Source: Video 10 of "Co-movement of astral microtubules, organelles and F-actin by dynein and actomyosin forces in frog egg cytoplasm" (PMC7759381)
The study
The authors use cell-free cytoplasm from Xenopus laevis eggs, put into interphase and held in a thin chamber (about 20 µm deep) between two passivated coverslips. Beads carrying an anti-Aurora kinase A antibody act as artificial microtubule organizing centers (MTOCs), from which microtubule asters grow. They image how microtubules, organelles and F-actin behave, and test the roles of dynein and actomyosin.

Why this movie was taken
It is one of the films of single, isolated asters used to follow organelles. F-actin has been fragmented with Cytochalasin D; no dynein inhibitor is listed. Three panels show the same field: left, microtubules (cyan, labelled tubulin); middle, endoplasmic reticulum (red, DiD membrane dye); right, acidic organelles (yellow, LysoTracker Red). In the paper, time is counted from warming the extract, about when aster growth starts. The printed clock runs from 3.0 to 23.3 min over 255 frames, so about 5 s per frame if evenly spaced. Scale bar 100 µm.

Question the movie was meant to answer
With F-actin fragmented, what happens to the endoplasmic reticulum and acidic organelles, where and when, as a microtubule aster grows?

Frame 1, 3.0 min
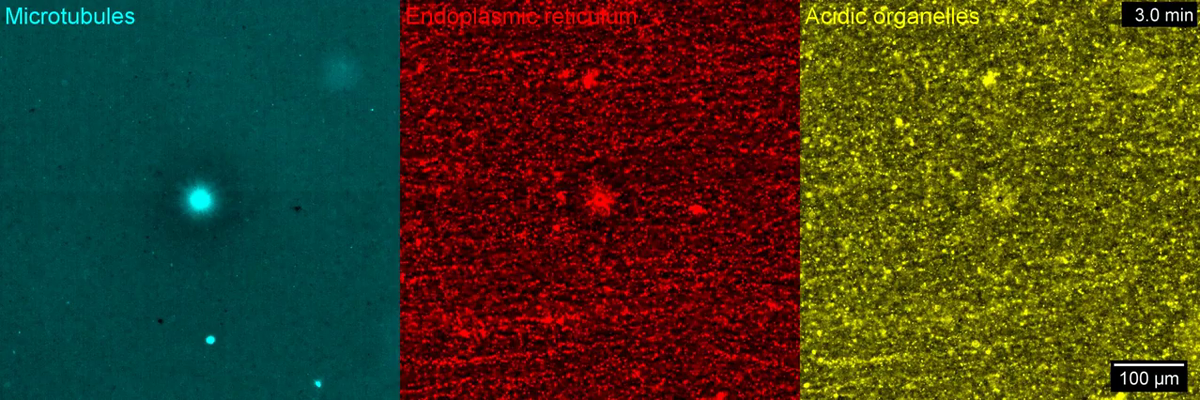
Egg cytoplasm can organise itself without a cell: an artificial MTOC nucleates microtubules with minus ends inward and plus ends growing outward, and the aster expands as plus ends polymerise and, in this extract, new microtubules are nucleated away from the centre (PMC5207775). Organelles can bind these tracks. Dynein carries cargo toward minus ends, while kinesins, or attachment to growing plus ends, can move membrane outward. In intact extract, actomyosin can also contract and pull on the cytoplasm. Here Cytochalasin D has fragmented F-actin while dynein is not inhibited, so the movie asks what microtubule-based forces do to ER and acidic organelles without a continuous actin network.

At 3 min the aster is young. Short microtubules radiate roughly 30-35 µm from a saturated tubulin core, and the dimmer zone around them may reflect soluble tubulin drawn into polymer, though uneven illumination could contribute. The aster has already begun to sort membrane: ER is gathered into a small, spiky cluster on the MTOC, and a ring about 35-50 µm out holds roughly a quarter less ER than the cytoplasm beyond. That pairing suggests early capture and probably dynein-driven transport along the first microtubules. Acidic organelles show only a modest enrichment at the MTOC and a barely thinner ring. Farther out both organelles remain scattered, with a few clumps that are probably pre-existing aggregates, so unorganised cytoplasm still fills most of the field.

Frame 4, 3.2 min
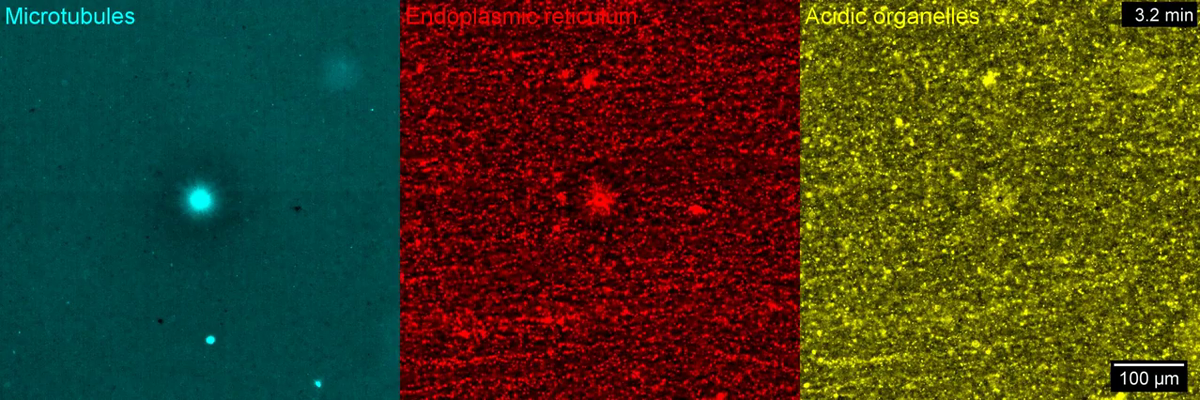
The young aster is still loading ER onto its centre, but 12-15 seconds is too short for a large change. The ER cluster on the MTOC looks slightly denser between its spikes, a gain close to the frame-to-frame flicker. ER about 40-60 µm out creeps inward at about 0.05 µm/s, whereas ER farther away is essentially still. The cluster's spikes run radially, as expected if membrane is held along the first microtubules, and dynein is probably drawing in these nearby pieces. The small gap at the cluster's middle is probably the bead itself, which excludes membrane.

Only the ER can be judged over this interval, because the microtubule and acidic-organelle images are refreshed about every 19 seconds and are unchanged from 3.0 min. They therefore cannot tell us whether the aster paused or widened. At the roughly 20 µm/min typical of asters in this extract (PMC5207775), it would have added 4-5 µm. Distant ER holds its position, so there is no sign of bulk cytoplasmic flow; any force on organelles is still local to the short microtubules.

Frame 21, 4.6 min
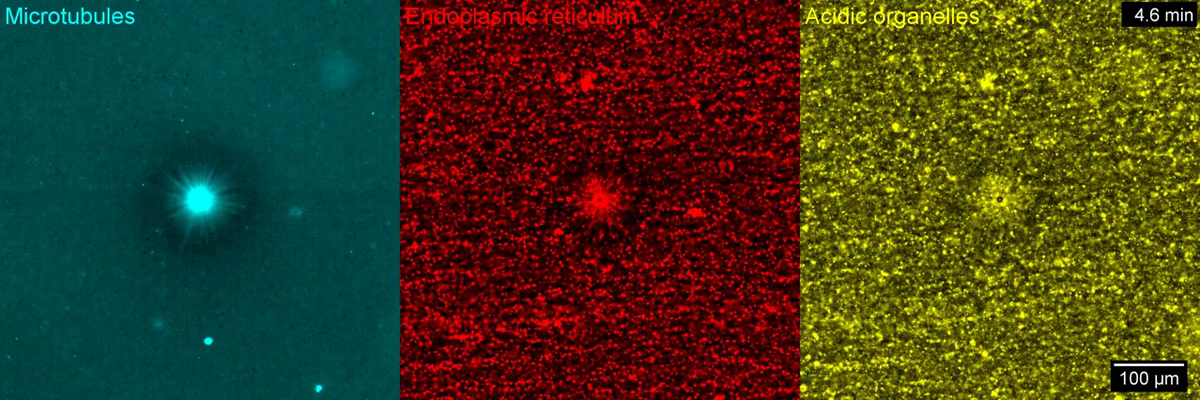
The aster has entered fast outward growth, and its microtubules are now gathering both organelles. The longest visible bundles reach roughly 65-70 µm from the MTOC, up from about 35 µm at the start. That is about 20 µm/min, matching asters grown from the same kind of bead in interphase extract (PMC5207775) and consistent with plus-end polymerisation. The dim tubulin halo has widened with the aster, which fits local depletion of soluble tubulin, although background correction could contribute.

The ER cluster has become denser and more regularly spoked, and the thinned zone around it has moved outward from about 40 to 55 µm, as expected if membrane is carried inward from newly reached cytoplasm, probably by dynein. Acidic organelles, modestly enriched before, now form a clear rosette around a small empty centre, supporting the idea that the bead excludes them, and a shallow thinned zone of their own. Their later build-up may reflect weaker or slower minus-end transport than that of ER.

Organelle clumps well outside the aster have barely moved, so reorganisation remains confined to the microtubule-filled region, with no sign of large-scale contraction.

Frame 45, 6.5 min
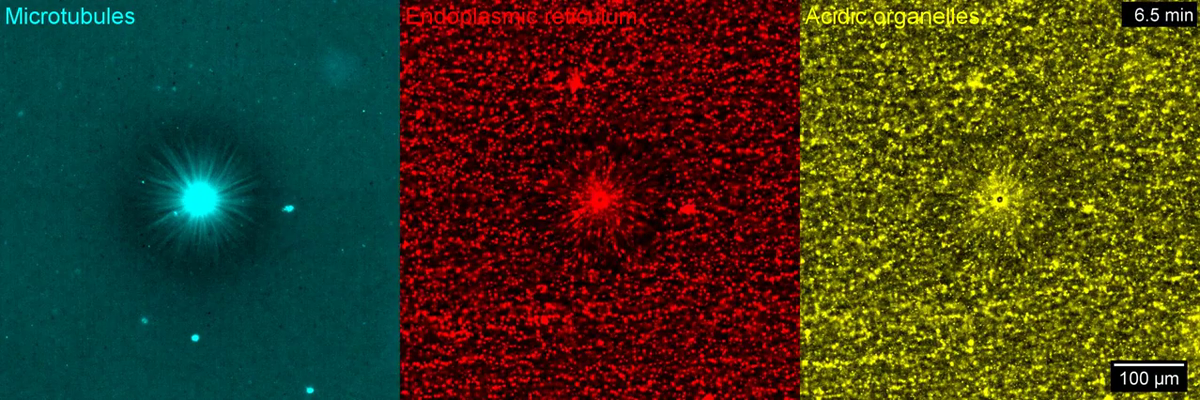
The aster's microtubule front is still advancing, and cargo starts moving inward once microtubules reach it. The longest visible bundles now extend about 105 µm, averaging 15-20 µm/min over this interval, and more bundles fill the aster. A tubulin-rich particle about 70 µm out stayed nearly still until 5.6 min, then travelled about 30 µm along the rays by 6.5 min. That is roughly 0.5 µm/s, a pace and direction that fit dynein-driven transport.

Both organelles show the same capture spreading outward. ER now forms longer spokes with patchy depletion at their outer edge, while acidic organelles pack more tightly around the bead and gain radial streaks. Inward delivery from newly invaded cytoplasm probably explains both.

Distant clumps above, below and beside the aster shift by some 10-20 µm in the same direction relative to the MTOC. They do not converge on it, so this is probably chamber drift rather than contraction.

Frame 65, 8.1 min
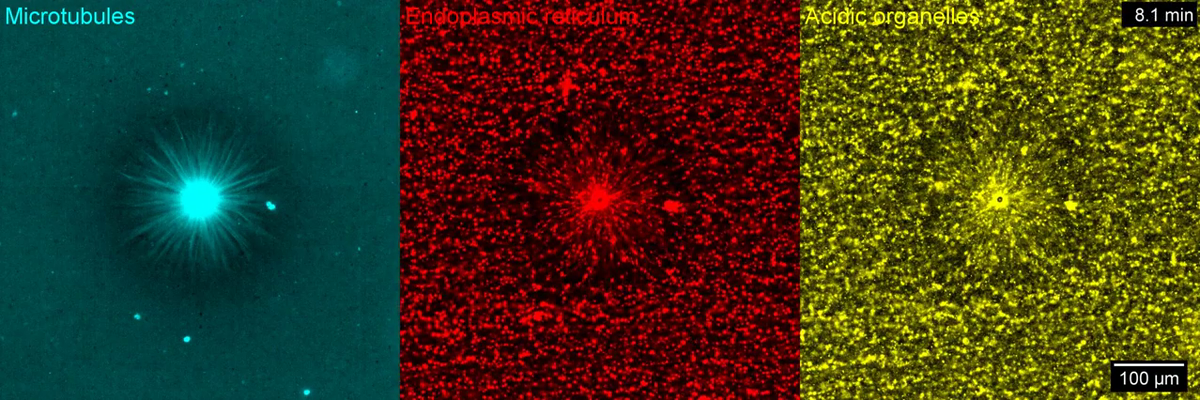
The aster keeps growing and now pulls in organelles all around its edge. Its longest visible bundles reach about 115-120 µm, roughly 12 µm/min since 6.5 min, although sparse peripheral microtubules may be too dim to see. ER about 80-120 µm out moves inward at 0.15-0.2 µm/s, faster than the ER behind it, while ER beyond 160 µm does not converge at all. Inward transport is therefore strongest where microtubules have just arrived. This leaves a nearly continuous ER-poor ring centred about 120 µm out, holding roughly a third less ER than the cytoplasm beyond. Acidic organelles form longer radial streaks and a shallower, patchier ring at the same radius.

The mixed aggregate beside the aster, which contains tubulin, ER and acidic organelles, shows the same local capture. It barely moved until about 7.3 min, then sped up toward the MTOC, covering about 14 µm between 7.6 and 8.1 min, about 0.4 µm/s. Other distant clumps hardly moved in that half minute, so chamber drift cannot explain the pull. The delayed start fits arrival of microtubules followed by dynein-driven transport.

The ER clump farther out has stretched slightly toward the aster, perhaps an early tug by its first microtubules.

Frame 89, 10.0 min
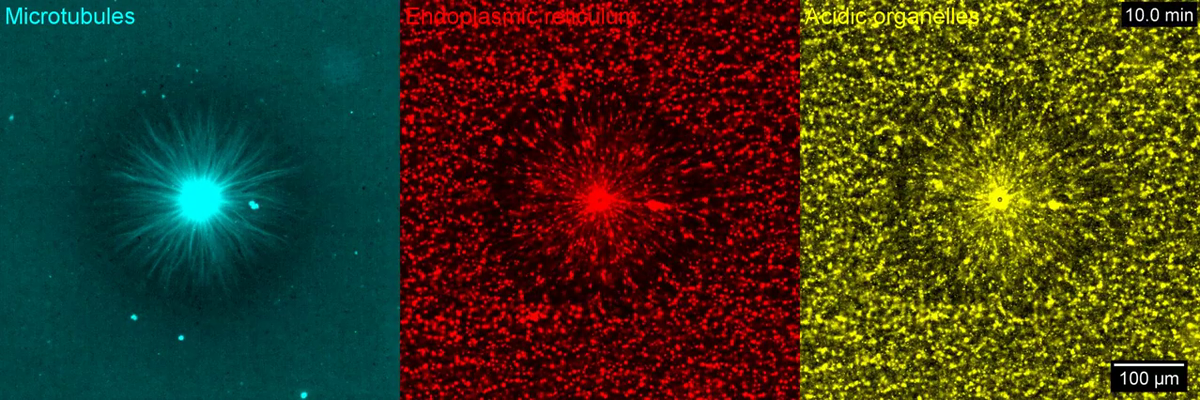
The aster is still expanding, and the zone of inward transport travels outward with its edge. Its longest visible bundles reach about 130-145 µm, some 10-12 µm/min, though dim peripheral microtubules may extend farther. The fastest ER motion, about 0.2 µm/s inward, now lies 120-140 µm out, and the ER-poor ring has moved from about 120 to 140 µm. Inside it, ER is more extensively combed into radial spokes and moves only about half as fast. Acidic organelles show a similar, somewhat shallower ring crossed by radial streaks. Minus-end transport by dynein in newly invaded cytoplasm probably explains both.

The mixed aggregate beside the aster moved about 25 µm closer, averaging roughly 0.2 µm/s, and its ER drew out along the rays. The earlier 0.4 µm/s burst was therefore not sustained, perhaps because drag or opposing motors slow large cargo. Some 5 µm may be shared drift, because distant particles shifted together. Large clumps are captured unevenly: one ER clump on the opposite side made no inward progress. ER beyond about 180 µm still does not converge, so large-scale contraction is absent.

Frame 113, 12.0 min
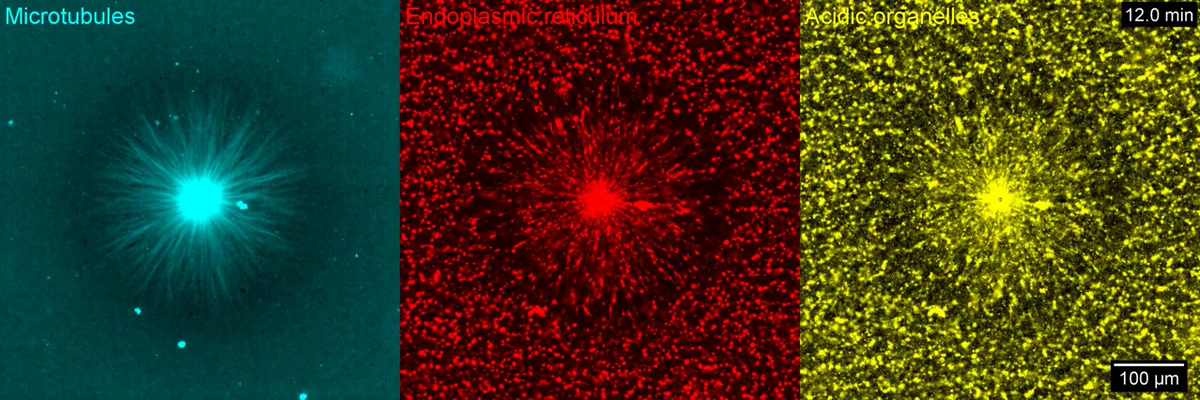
The aster's pull now reaches cytoplasm that held its place until recently, and delivery to the centre continues. Around the whole aster, ER 140-180 µm out moves inward at 0.2-0.25 µm/s, about twice as fast as ER nearer the core, while ER beyond 200 µm is still. The visible bundles are now about 140-155 µm long, so this burst sits at and just beyond their tips, where sparse microtubules are probably arriving. ER spokes extend into much of the formerly dark ring while the ring's outer edge moves out to roughly 160-180 µm, so the depleted zone travels and is refilled by membrane from farther out. ER and acidic organelles both form larger, denser cores.

A mixed tubulin, ER and acidic-organelle aggregate about 190 µm from the MTOC stayed put until roughly 11 min, then moved some 10 µm inward. A neighbouring tubulin particle at similar distance moved about 10 µm away, so shared drift or contraction does not explain this. Its delayed start fits dynein pulling on newly arrived microtubules.

The large aggregate closer in advanced only about 15 µm, near 0.14 µm/s; crowding or drag may be slowing it.

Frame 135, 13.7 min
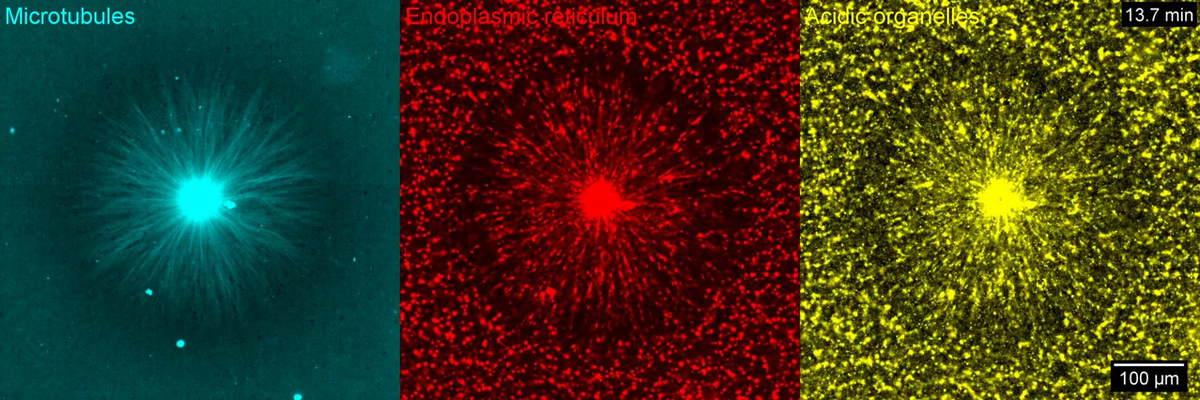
The aster is now hauling in the outlying mixed aggregate in earnest, extending the pattern of late, local capture. That aggregate crept at first, then sped up after about 12.5 min, closing from roughly 180 to 150 µm from the MTOC at about 0.4 µm/s, a pace that fits dynein. Its tubulin-rich neighbour, about 205 µm out, stayed nearly still, so the force probably comes from microtubules binding one cargo and not the other, not from bulk contraction. The larger aggregate near the core is slower, about 0.15-0.2 µm/s, as before.

The longest visible bundles now extend about 155-170 µm. ER spokes lengthen with them, and the depleted zone beyond has moved out to roughly 190 µm, led by ER moving inward at 0.25-0.3 µm/s in every direction around the aster. This supports a travelling front of inward transport. Acidic organelles follow with longer streaks and a ring that is now about as deep as the ER ring, moving inward at about 0.15-0.2 µm/s. Both organelle cores keep widening, and the bead gap at their middle fills in steadily, as expected from continued delivery around and over the bead.

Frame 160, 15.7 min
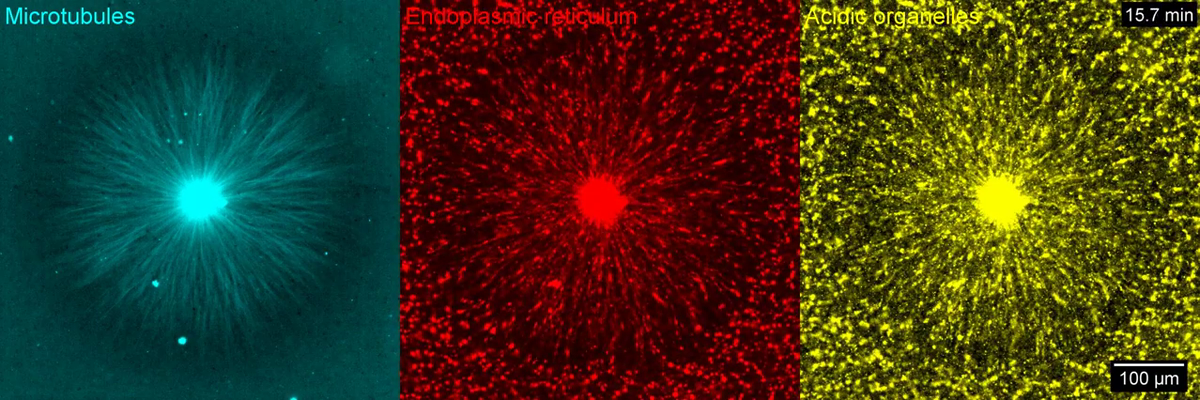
The aster is still expanding, somewhat faster than earlier, and has now finished delivering its nearest large cargo. Between about 14 and 15 min the mixed aggregate beside the core stops being distinguishable, and the tapered ER and acidic-organelle cores round up. This suggests it was pulled into the minus-end-rich centre and packed there, although saturation hides how it was incorporated.

The longest microtubule bundles now reach about 180-200 µm, an advance of roughly 15-20 µm/min. At this new periphery, rounded ER pieces stretch into radial streaks, inner ones first, as ER 200-240 µm out moves inward at nearly 0.3 µm/s, and the thinned zone shifts to about 220 µm. Acidic organelles align and thin out there to a similar degree, moving inward at about 0.2 µm/s, so the same capture process seems to act on both.

The outlying aggregate slowed to about 0.13 µm/s, again an early burst followed by a crawl. Its neighbour, about 200 µm out, shifted only some 5 µm inward, too little to call capture. Cytoplasm beyond the burst zone still barely moves, so bulk contraction remains unsupported.

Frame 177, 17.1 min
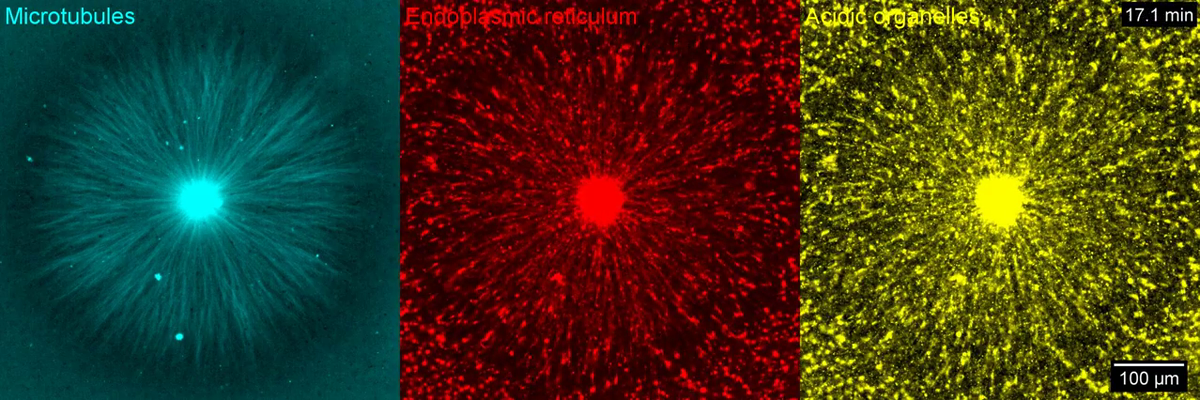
The aster is now moving cargo near the edges of the field as its growing periphery reaches fresh cytoplasm. Its longest visible bundles extend about 205-225 µm, still advancing roughly 15-20 µm/min, so growth shows no sign of stalling. The zone of fastest inward ER motion, about 0.3 µm/s, has moved with it to roughly 240-270 µm, and acidic organelles show the same burst there at about 0.2 µm/s.

An outlying aggregate containing tubulin and acidic organelles gives the clearest single response. It moved mainly sideways until about 16 min, then closed from roughly 280 to 250 µm from the MTOC at about 0.5 µm/s. This fits late capture by sparse microtubules and dynein transport, although its oblique path suggests a tilted track or some local flow. Around it, acidic organelles and ER pieces change from rounded clumps to radial streaks, and largely unaligned material now remains mostly in the corners.

Nearer cargo behaves differently: the previously captured aggregate creeps inward at about 0.12 µm/s, and its neighbour moves only some 5-8 µm. ER in the inner aster has slowed to below 0.1 µm/s, so transport is strongest at the edge, unlike a uniform contraction. The organelle cores are saturated, but their slow widening shows delivery continuing.

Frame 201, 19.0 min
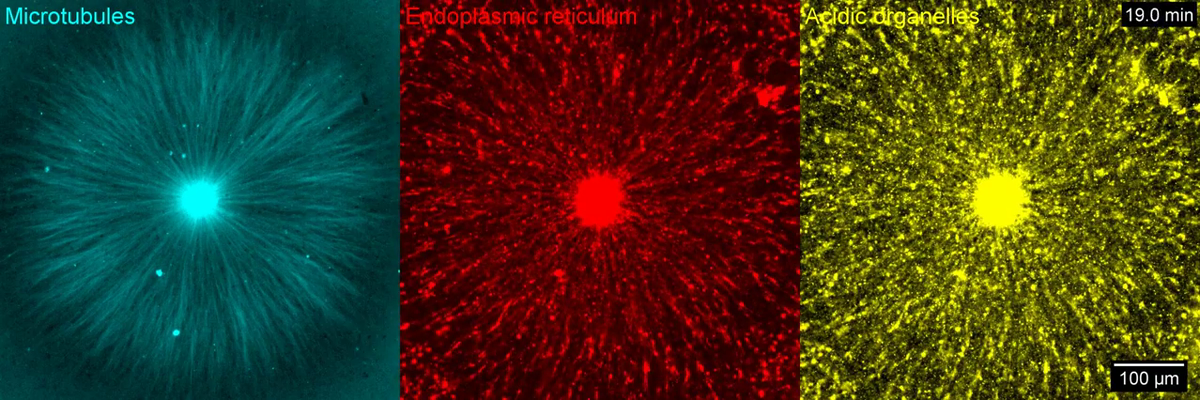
The aster's zone of fast inward transport is now leaving the field, and a very large cargo at the edge answers. A mixed ER and acidic-organelle aggregate, which excludes tubulin, barely moved at the field's edge until about 18 min. It then accelerated to roughly 0.8-0.9 µm/s and by 19 min lay about 280 µm from the MTOC. The late start and mostly radial path fit microtubule arrival followed by dynein hauling, probably by many motors. Organelle-poor pockets open around it, bordered by ER strands, so it may be dragging linked membrane or disturbing nearby cytoplasm.

The longest visible microtubule bundles reach about 230-250 µm, and ER is radially streaked almost into the corners, with acidic organelles following less completely. ER about 270 µm out moved inward at nearly 0.3 µm/s at 17.4 min but only about half as fast by 19 min, and inner ER moves at about 0.05 µm/s, so each region bursts and then slows as the front passes. The outlying aggregate on the opposite side slowed likewise, from its burst to about 0.25 µm/s, closing to roughly 220 µm. Another small particle moved some 11-13 µm inward, while the two nearer aggregates shifted only 5-8 µm. This burst at the edge favours local transport over uniform contraction.

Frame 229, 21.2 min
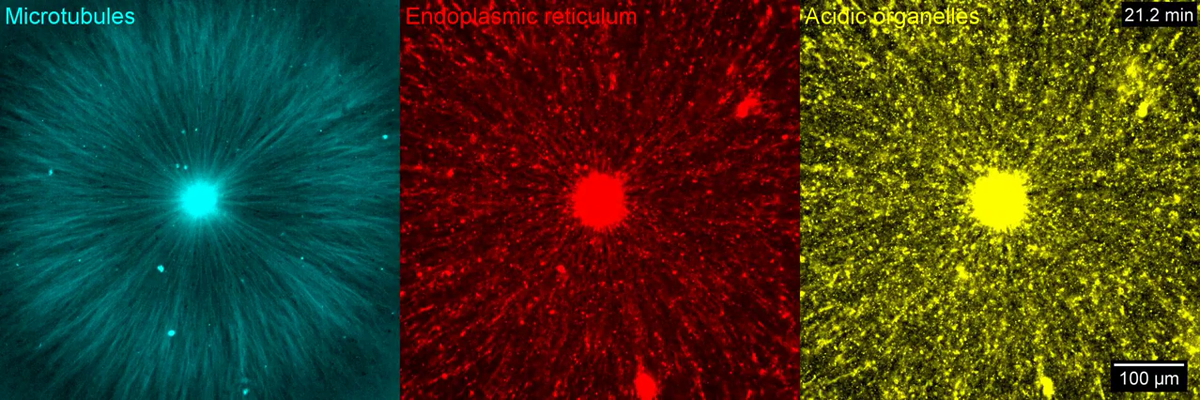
The aster has outgrown the view, and organelle transport within it has slowed to a crawl. Its microtubule bundles run to the field's sides, at least 270 µm from the MTOC, so front speed can be judged only toward the corners, where they still fade out. ER beyond about 100 µm now moves inward at only 0.03-0.05 µm/s, several times slower than during the burst at the edge.

The large ER and acidic-organelle aggregate repeats the burst-then-crawl pattern: it covered about 10 µm at 0.4 µm/s until 19.4 min, then slowed to roughly 0.2 µm/s and lies near 245 µm. Drag from attached membrane, or opposing motors, could explain the slowing. A second large aggregate, carrying ER, acidic organelles and some tubulin, entered from another side by about 20.1 min and reached roughly 265-270 µm, while a tubulin particle entered from a third.

Two small particles near the core moved inward about 15-20 µm, yet a larger aggregate farther out shifted only sideways. Uneven local transport, probably by dynein, therefore remains the better explanation than uniform contraction. ER streaks now reach the corners and look finer, and its saturated core has widened slightly, consistent with continued delivery.

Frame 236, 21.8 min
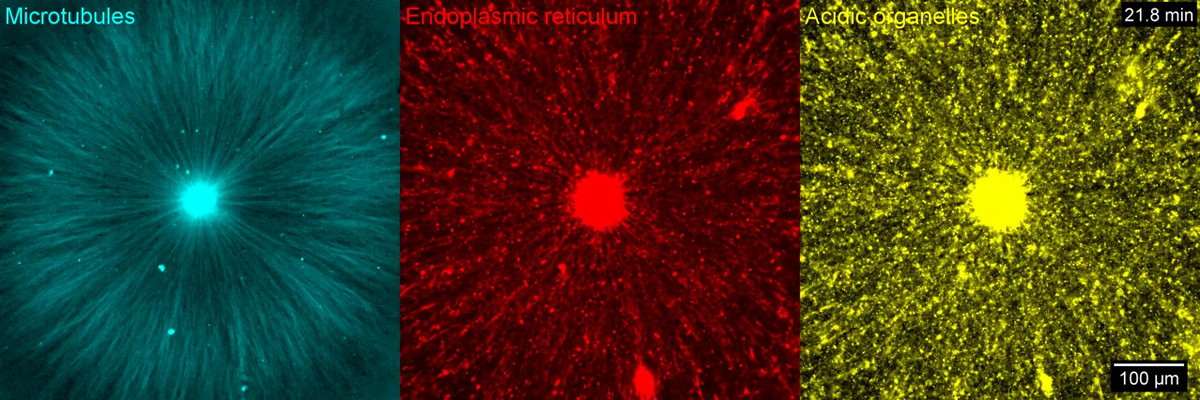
The aster continues slow inward hauling at its periphery, and about 35 seconds is too short for any new phase. The large ER and acidic-organelle aggregate came about 8 µm closer to the MTOC, roughly 0.2 µm/s, so it is still in the slower phase that followed its burst. Its ER became more tapered, with a narrower inner end pointing along the rays and strands trailing behind. That shape suggests its leading side is being pulled, probably by dynein, while drag from linked membrane holds back the rest.

The second large aggregate, on another side, advanced about as far. Both outpace the surrounding ER streaks, which creep at 0.02-0.05 µm/s, so a weak shared motion cannot account for their approach. Microtubules and tubulin-rich particles were re-imaged only once in this interval, about 19 seconds after 21.2 min: one small particle beside the core had jumped some 8 µm inward, while its neighbour and the larger aggregates shifted by a few micrometres at most. The microtubules still fade toward the corners without a clear advance. ER and acidic organelles keep their radial streaks, and their saturated cores widen only marginally.

